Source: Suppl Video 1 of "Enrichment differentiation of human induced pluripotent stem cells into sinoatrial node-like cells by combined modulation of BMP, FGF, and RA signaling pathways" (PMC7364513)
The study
The authors differentiate hiPSC toward cardiomyocytes by timed changes in Wnt signalling, and test how modulating BMP, FGF and retinoic acid signalling affects which cardiomyocyte subtype forms.

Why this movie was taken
It is part of checking the basic GiWi differentiation procedure, before the other pathways are modulated. hiPSC on Matrigel received a GSK3 inhibitor (CHIR99021, 10 µM) for 24 h from day 0, then a Wnt inhibitor (IWP2, 5 µM) for 48 h from day 3. The culture is filmed live at day 21. Suppl Video 2 is the comparison: spontaneously differentiated cells without GiWi treatment. The caption gives only the video number; these details come from the text. The view is a single transmitted-light field, apparently unstained, inside a round bright area with a dark surround. Frame interval, magnification and scale are not stated, and no clock or scale bar is visible in the first and last frames.

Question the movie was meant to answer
What activity, if any, do the cells show at day 21 of this protocol, and how widespread is it in the field?

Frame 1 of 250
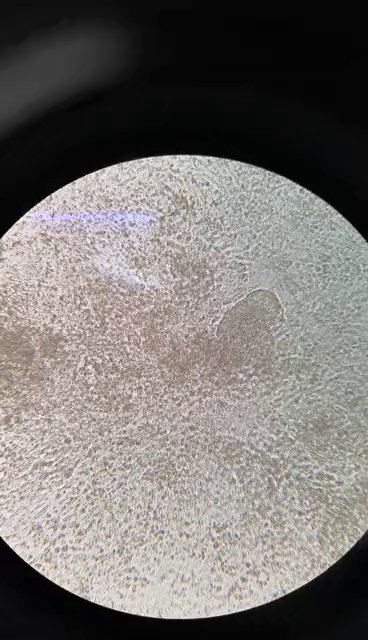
By day 21 the hiPSC have become a confluent, multilayered tissue, which the protocol was meant to push toward heart muscle. In other work, CHIR99021 blocks GSK3 so that β-catenin accumulates and drives cells into mesoderm; IWP2 then stops Wnt secretion, letting that mesoderm take a cardiac fate. The resulting cardiomyocytes are typically immature and fire spontaneously. Each action potential admits calcium, which triggers further release from the sarcoplasmic reticulum and shortens the sarcomeres, while gap junctions pass the excitation to neighbours, so a connected sheet can beat as one. Non-muscle cells usually persist among them and may be tugged passively.

Here the cells cover essentially the whole field. They pile into denser patches that transmit less light, including a thick mound near the centre with a sharp, rounded free edge, perhaps where the sheet has folded or pulled back. Below it, cells line up in streams, suggesting tension or shared orientation. Without a stain, neither this architecture nor cell shape identifies cardiomyocytes, and one still cannot show beating. The test is whether cells shorten and relax rhythmically, and whether they do so in isolated patches or together. True contraction should deform tissue locally, whereas camera shake would shift everything equally.

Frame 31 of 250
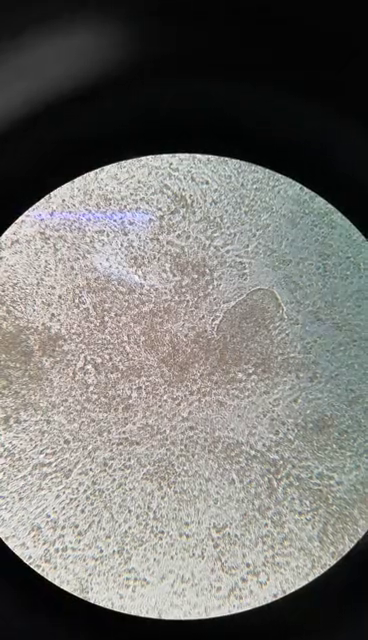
Heart muscle in this culture beats: the tissue shortens and recoils twice before coming to rest. The sheet between the far dark patch and the central dense tissue is drawn together from both sides, and cells beyond the mound's far flank are pulled toward the small dense patch there. The opening frame seems to catch the tail of an earlier beat. The two full beats peak about 14 frames apart, near frames 7 and 21, and by frame 31 the cells are back at their resting spacing. The camera also shifts the whole field, but that movement is uniform, whereas these strokes draw neighbouring regions in opposite directions.

Rhythmic inward pulls that reverse within several frames are what cardiomyocytes do when calcium triggers sarcomere shortening and is then pumped back into the sarcoplasmic reticulum and out of the cell. The mound mostly rides along and the farthest part of the streams stays still, so the force comes from the sheet on either side of the mound. The darkening beyond the mound passes over cells in place, which is lighting.

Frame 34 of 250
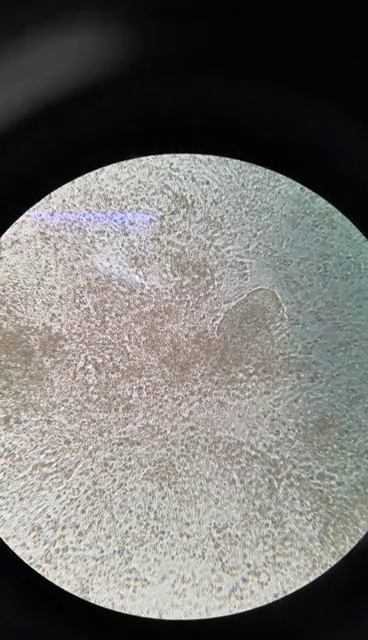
The muscle is at rest between beats. Across these three frame steps the regions that shortened and recoiled earlier hold their relaxed spacing, and the mound and streams stay put as well. Calcium is probably low and the sarcomeres slack while the pacemaking cells depolarise toward threshold. Small differences in fine grain have no consistent direction and are no larger than frame-to-frame flicker.

The stillness says nothing against beating, because it falls after a completed relaxation. If the movie runs near ordinary video rate, which is not stated, three steps last only about a tenth of a second, well within a diastolic pause.

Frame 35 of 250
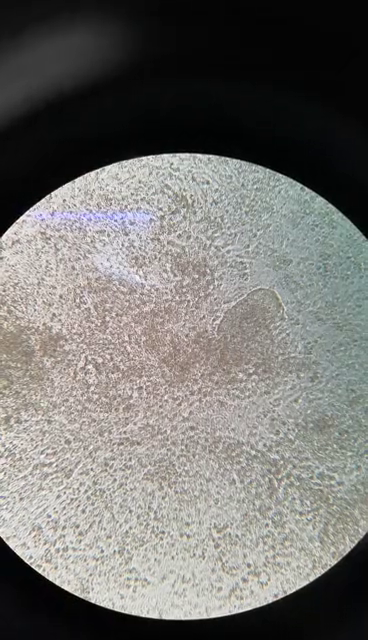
The muscle is still relaxed. The beating regions on either side of the mound keep their resting spacing over this single step, and the mound keeps its curve and both ends of its free edge. Fine cell detail becomes crisper without the outlines moving, so this is the video image being refreshed, not cells shortening or rounding up.

The pause continues the quiet phase that followed the last recoil, with calcium probably low and the cells waiting for the next excitation. One step cannot show how long the pause will last or what sets its length.

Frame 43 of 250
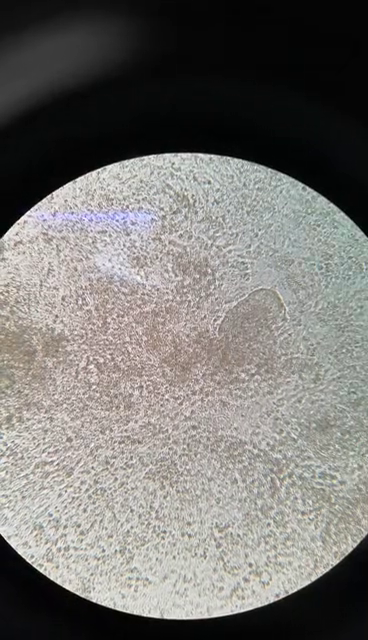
The heart muscle fires again. The sheet stays slack for the first few steps, then from about frame 39 it shortens quickly and by frames 41-43 is held at full shortening. Cells on opposite sides of the band between the far dark patch and the central dense tissue are drawn toward each other by roughly a fifth of a cell spacing each. At the same time the cells beyond the mound are pulled toward the small dense patch there. The two regions start within about a frame of each other, as expected if one excitation reaches both.

The mound's free edge shifts less than the active sheet, so it is probably tugged rather than generating the stroke. The nearer part of the streams is drawn in and their farthest part stays still, which rules out the camera as the cause. The sheet beyond the mound brightens as shading passes off, not because it thins.

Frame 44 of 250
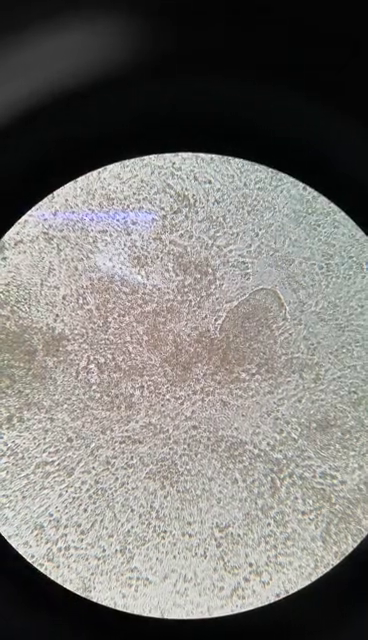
The muscle begins to let go. In this single step the band between the far dark patch and the central dense tissue gives back part of its shortening, while the region beyond the mound is still held close to its peak. The beginning of relaxation probably reflects calcium being pumped back into the sarcoplasmic reticulum and out of the cells, so that cross-bridges detach and the stretched neighbours recoil.

The slight lead of one region over the other could mean that it was excited first or that its cells relax faster. A single step, across which the image detail is also refreshed, cannot decide between these. The mound hardly moves, consistent with passive tissue between the two contracting regions.

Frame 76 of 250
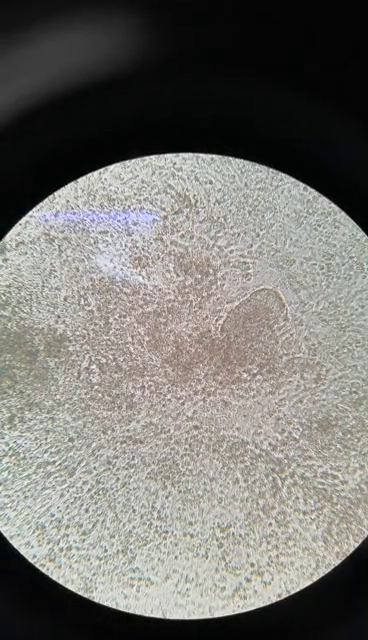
The muscle finishes relaxing, rests, beats once more, recoils, and is fully shortened again at the end of this interval. After the recoil it stays slack for about ten frames. The next stroke peaks near frame 63 and the following one near 75, only about 12 frames later, compared with about 22 frames for the interval before. The same two regions act each time: the band between the far dark patch and the central dense tissue, and the sheet beside the small dense patch beyond the mound.

The second stroke starts almost as soon as the first has relaxed, so the cells recovered excitability and cleared enough calcium within that short gap. Pacing is therefore uneven from beat to beat. Beat-rate variability is a known property of spontaneously active hiPSC-derived cardiomyocytes (PMC6773847), though variable pacemaking and intermittently blocked conduction could both produce it here. The mound rides along with small displacements, and the farthest streams stay still.

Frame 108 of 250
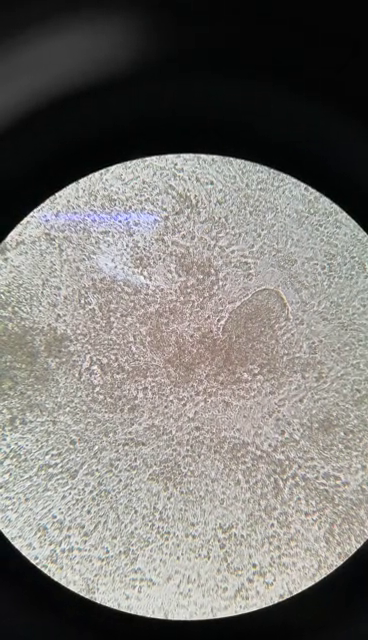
The muscle relaxes, pauses and completes one more beat. It recoils by about frame 82, stays slack for roughly ten frames, shortens again to a peak near frame 97, and has relaxed by about frame 103. The interval from the previous peak is about 22 frames, so the closely spaced beat just before was followed by a longer wait.

Shortening takes about three frames and relaxation about five or six. That asymmetry fits cardiomyocytes, in which calcium is released quickly and removed more slowly. The pull again converges on the band beside the far dark patch and on the region beyond the mound's lower flank, and both regions move together. Softening of fine detail around the mound late in the interval spreads across the field and reflects image sharpness, not tissue tilting.

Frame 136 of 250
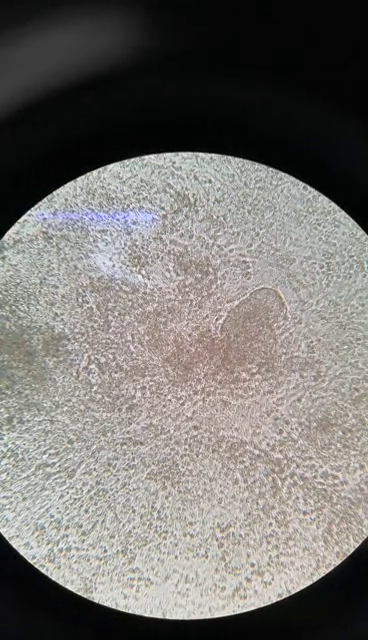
The muscle beats once, midway through this interval, and is back at rest by its end. Shortening starts near frame 118, peaks near 121 and is released by about 126. The band between the far dark patch and the central dense tissue closes from both sides, while the cells beyond the mound are pulled away from it toward the small dense patch. The previous peak was about 24 frames earlier.

The mound is displaced by about half as much as the most active sheet and then returns to where it was, with little change in width. It is therefore probably passive or weakly active tissue, tugged by calcium-driven sarcomere shortening on either side. The central dense tissue lies between the two contracting regions and is slightly stretched by each stroke. The far end of the streams does not move, so this is not a camera movement.

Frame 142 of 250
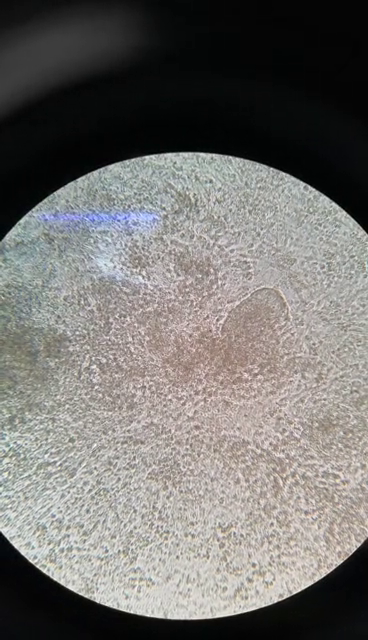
The muscle fires again. The sheet stays slack until about frame 140, then shortens abruptly and by frame 142 has almost reached full contraction. Cells on both sides of the band by the far dark patch are drawn toward each other, and those beyond the mound are pulled toward the small dense patch.

The mound becomes slightly wider as the beat develops. One end of its free edge is drawn toward the contracting band while its far flank lags or holds, so active muscle probably stretches the mound between them. This outward tug is therefore the stroke, not the recoil. It follows the previous peak by about 22 frames if the peak falls here. The shading over the far side of the sheet darkens over an unchanged cell pattern, which is lighting.

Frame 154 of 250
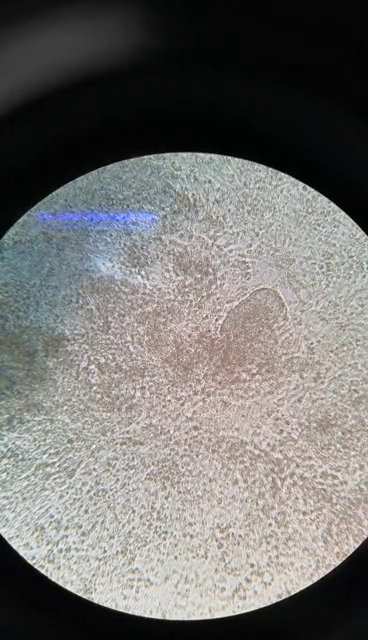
The muscle holds its contraction briefly, relaxes, rests for a few frames, and begins another stroke just as the interval ends. Full shortening lasts to about frame 144 and the tissue is slack by about 150. By frame 154 the band near the far dark patch and the sheet beyond the mound have both started to shorten again. The rest lasts only a few frames, so this is another closely spaced pair of beats after longer gaps.

The mound's edge returns as the muscle lets go, so its inward position is rest and its outward position marks the beat. It moves less than the sheet around it and is probably pulled. Activity is not confined to the mound: both contracting regions lie outside it and act almost together, as expected if gap junctions carry one excitation through the sheet. The darkening side keeps its cell pattern, which is lighting.

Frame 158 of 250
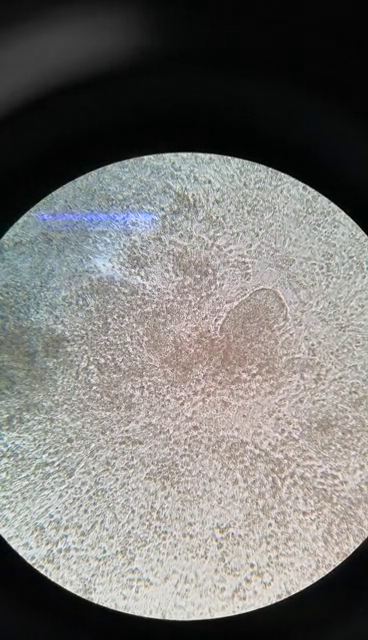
The muscle shortens to a new peak. The contraction that was just beginning grows through all four steps, and by frame 158 the band beside the far dark patch and the region beyond the mound are both fully drawn in. The peak comes only about 15 frames after the previous one.

The mound's far flank moves outward by about half as much as the most active sheet, toward the contracting region beyond it, while the opposite end of its free edge moves little. The mound is widened slightly, as expected of passive tissue pulled by muscle at its side. The farthest streams stay still. The brightening of the sheet passes over an unchanged cell pattern and is lighting.

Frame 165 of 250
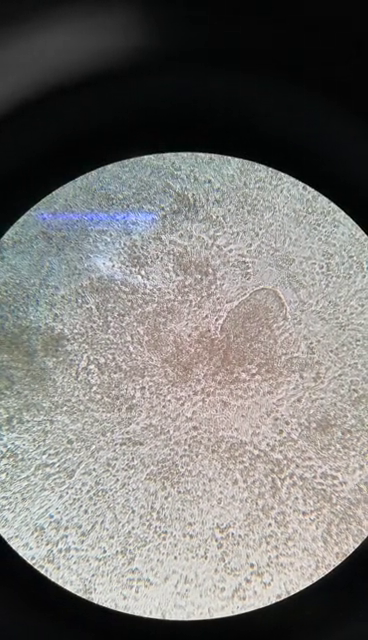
The muscle relaxes. Over these seven frames the band near the far dark patch and the sheet beyond the mound give back most of their shortening, slowly at first and then more quickly, and approach their resting spacing. The mound's far flank eases back with them.

The recoil is probably driven by calcium removal, which lets cross-bridges detach, and by the elastic pull of the tissue stretched around and between the two contracting regions. Release takes longer than the shortening that preceded it, as is usual for cardiac muscle. The shading over the far side changes without moving the cells, which is lighting.

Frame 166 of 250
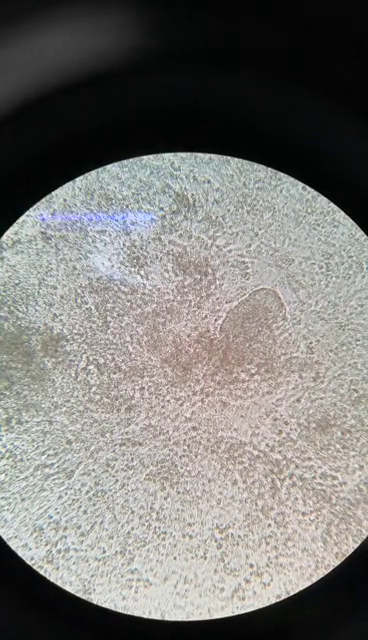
The muscle completes the last part of its relaxation. In this single step the regions on either side of the mound ease a little further toward their resting spacing, in the direction opposite to a beat. The image detail is refreshed at the same moment, so part of this last recoil may have happened over the preceding frames and only become visible now.

Nothing suggests a new stroke: calcium is probably low and the sarcomeres are nearly slack. The far side of the sheet brightens sharply while its dense patches keep their arrangement, which is lighting and not contraction spreading there.

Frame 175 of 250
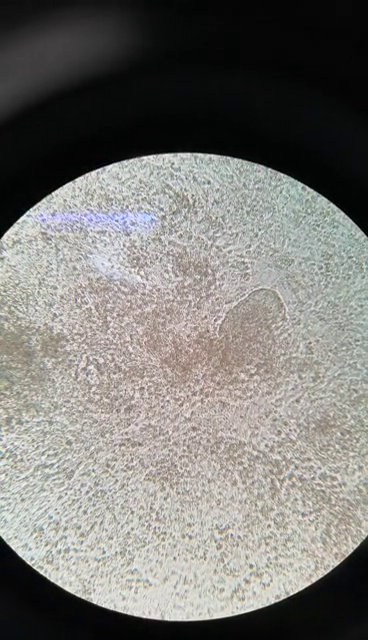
The muscle is at rest. Through these nine steps the band by the far dark patch, the sheet beyond the mound and the mound itself all keep their relaxed positions. This is a diastolic pause that follows two closely spaced beats.

The cells are probably between excitations, with calcium low and the pacemaking cells drifting toward threshold. Long pauses alternating with short ones show that the spontaneous rhythm is irregular. Why it varies cannot be read from movement alone: the pacemaker may fire unevenly, or some impulses may fail to reach this part of the sheet. Shading still changes over the cells without moving them.

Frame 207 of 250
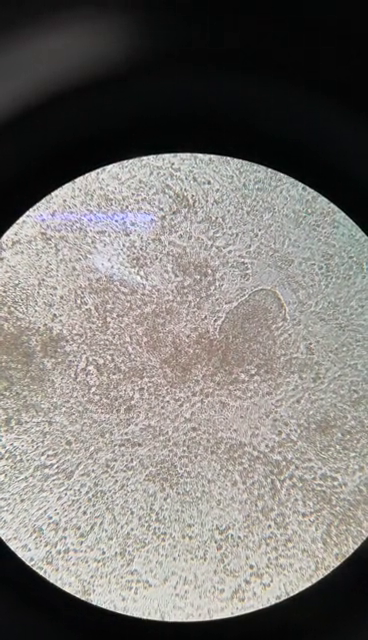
The muscle ends its long pause and beats twice in quick succession. It shortens from about frame 183 to a peak near 186, recoils almost fully, shortens again to a peak near 198, and is at rest by about 204. The pause before the first peak was about 28 frames peak to peak, and the pair is separated by only about 12. Long and short intervals thus recur without a steady rhythm.

The same two regions pull each time, the band between the far dark patch and the central dense tissue and the sheet beside the small dense patch beyond the mound, and they start within about a frame of each other. Cells in the nearer part of the streams are drawn toward these regions while the farthest ones stay still. The mound is tugged and returns, so at the end of the interval its edge lies where it began.

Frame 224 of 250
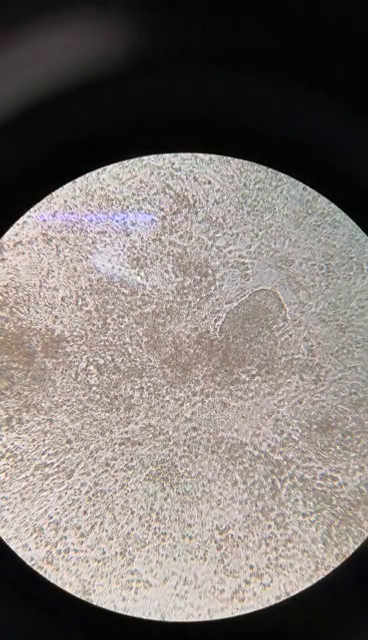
The muscle rests and then beats. It stays slack for about ten frames, begins to shorten near frame 218, and reaches its peak near 222. At frame 224 it is still contracted. The stroke follows the previous peak by about 24 frames, one of the longer intervals.

As before, cells on both sides of the band by the far dark patch converge, and those beyond the mound move toward the small dense patch. The nearer part of the streams is drawn along, but their far end stays still. These distant aligned cells are therefore either non-muscle or muscle that is not excited. The shift in tone across the field lies over an unchanged cell pattern and is lighting or camera adjustment, not tissue thickening.

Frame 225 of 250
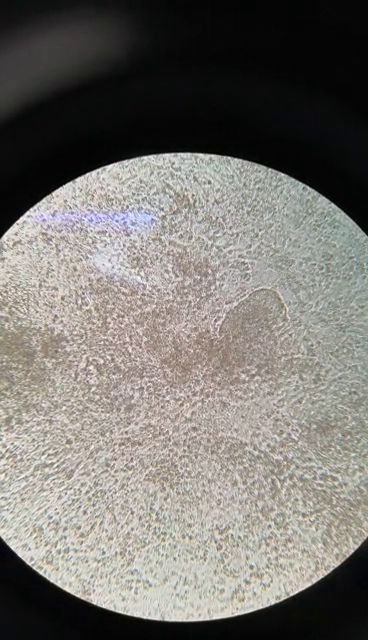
The muscle relaxes quickly. In this single step the band between the far dark patch and the central dense tissue and the sheet beyond the mound both give back a sizeable part of their shortening. The cells in both regions move back toward their resting spacing together, so the release is as coordinated as the stroke.

Fine texture sharpens across the field at the same moment, and the image refresh may have compressed several frames of recoil into one. The direction is nonetheless the one expected as calcium is cleared and the stretched tissue pulls the sheet open again.

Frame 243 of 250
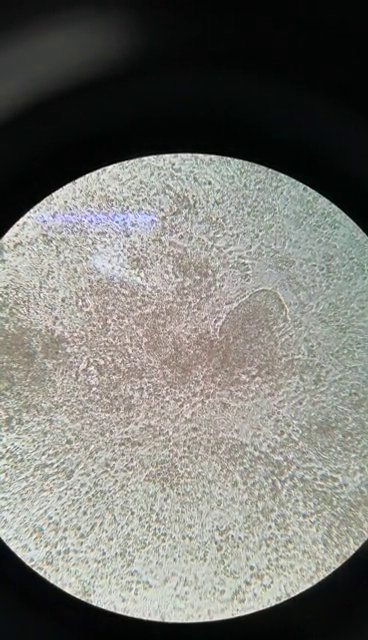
The muscle finishes relaxing, beats again, relaxes, and is contracting once more by the end of this interval. It reaches rest for only a frame or so near 228, shortens to a peak near 233, recoils by about 240, and begins the next stroke at about 242. These beats come about 11-12 frames apart, so the sheet has moved from alternating gaps to a short run at its fastest pace, with almost no rest between strokes.

The cells are therefore re-excited as soon as they have relaxed. Faster pacemaking would do this, and so would an impulse re-entering the sheet; the movement cannot separate them. Both contracting regions keep taking part in every stroke, so conduction between them holds at this pace. The mound rides along with small displacements, and the gradual change in tone is lighting or camera adjustment.

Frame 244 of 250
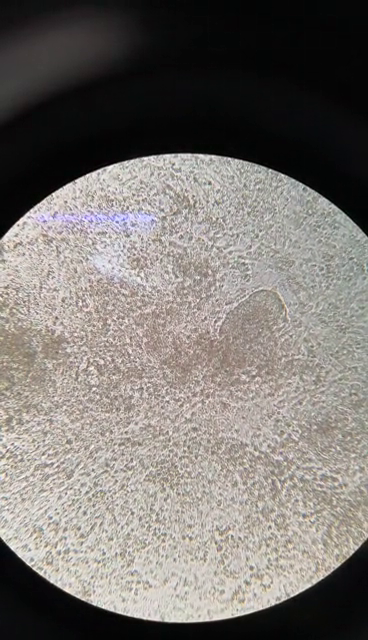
The muscle is held near full shortening. The stroke that had just begun adds only a little movement in this step, and both the band near the far dark patch and the sheet beyond the mound stay drawn in. Calcium is probably still high and cross-bridges engaged.

The mound's edge and the distant streams hardly move, as in earlier beats. Tone shifts and fine texture sharpens across the whole field, which is the image being refreshed and not cells thickening or rounding up.

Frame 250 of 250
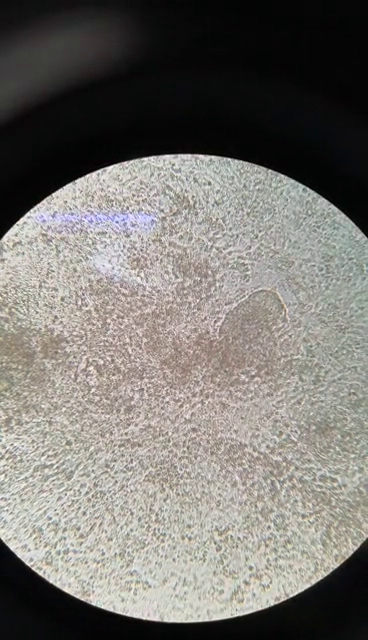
The movie ends as the muscle lets go of its last beat. The sheet stays shortened for a few frames and then relaxes from about frame 247. By frame 250 the upper part of the band beside the far dark patch has largely recoiled, while the sheet beyond the mound is still partly contracted. The tissue is therefore caught in mid-relaxation, not at rest. The mound and the farthest streams again move little.

Across the whole movie the heart muscle contracts 14 times at irregular intervals of about 11 to 28 frames. Roughly a third of the visible sheet moves clearly, in two regions that beat together on either side of the mound. This is the spontaneous, coordinated contraction the GiWi protocol was meant to yield. Movement cannot tell which cells are muscle and which are towed, nor which cardiomyocyte subtype they are; troponin staining and voltage or calcium imaging of the same field would.

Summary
In this protocol, GSK3 inhibition followed by Wnt inhibition steers hiPSC through mesoderm toward cardiomyocytes; in other GiWi cultures mesoderm genes peak in the first days and cardiac genes by about day 7 (PMC8226172). Such cells fire spontaneously: calcium rises, sarcomeres shorten, then calcium is cleared and they relax. Gap junctions can spread excitation, and non-muscle neighbours are tugged passively.

Here the confluent day-21 tissue beats throughout the movie. It contracts 14 times, with peaks near frames 7, 21, 42, 63, 76, 98, 121, 143, 158, 186, 198, 222, 233 and 245. Each beat shortens in about three frames and relaxes over five or six. The sheet converges on two regions: a band between the far dark patch and the central dense tissue, and an area beside the small dense patch beyond the mound. Cells move by up to about a fifth of a cell spacing. The central dense tissue is slightly stretched between the two, and the mound is tugged. The farthest part of the streams stays still. Slow drift and enlargement of the whole view come from the camera.

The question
The movie answers it. At day 21 the cells show spontaneous, rhythmic contraction, which is strong evidence for functional cardiomyocytes. It is regional, not field-wide: roughly a third of the visible sheet moves clearly, in two areas that start within about a frame of each other in every beat. Neighbouring regions move in opposite directions and the far streams do not move, so camera motion cannot explain it. The comparison culture without GiWi treatment (Suppl Video 2) shows no such rhythm. Peaks come every 18 frames on average, about 80-100 beats per minute if the movie runs near video rate, which is not stated. Movement alone cannot give the subtype, or say which moving cells contract and which are towed.

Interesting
The rhythm is irregular. Intervals range from about 11 to 28 frames, long and short gaps intermix, and the last three beats come in a quick run. Spontaneous hiPSC-derived cardiomyocytes are known to vary their rate (PMC6773847), but uneven pacemaking, blocked impulses and re-entry would look alike here. The irregularity is clear; its cause is a guess. Voltage imaging of the whole sheet would separate these.

Two separate regions contract nearly in unison, with the one by the far dark patch perhaps leading by less than a frame. A shared pacemaker and gap-junction conduction through the tissue between them is the simplest reading. In other hiPSC-cardiomyocyte sheets one electrical wave can start contraction at several sites (PMC7511828). The synchrony is well supported, the lead is not. High-speed calcium imaging, or a cut between the regions, would test it.

The mound and central dense tissue look the most muscular but move mainly as passengers. They may be non-muscle, or muscle too thick or too balanced by its neighbours to shorten visibly. Troponin and vimentin staining of the same field would tell, so density alone should not be taken to mark the beating cells.

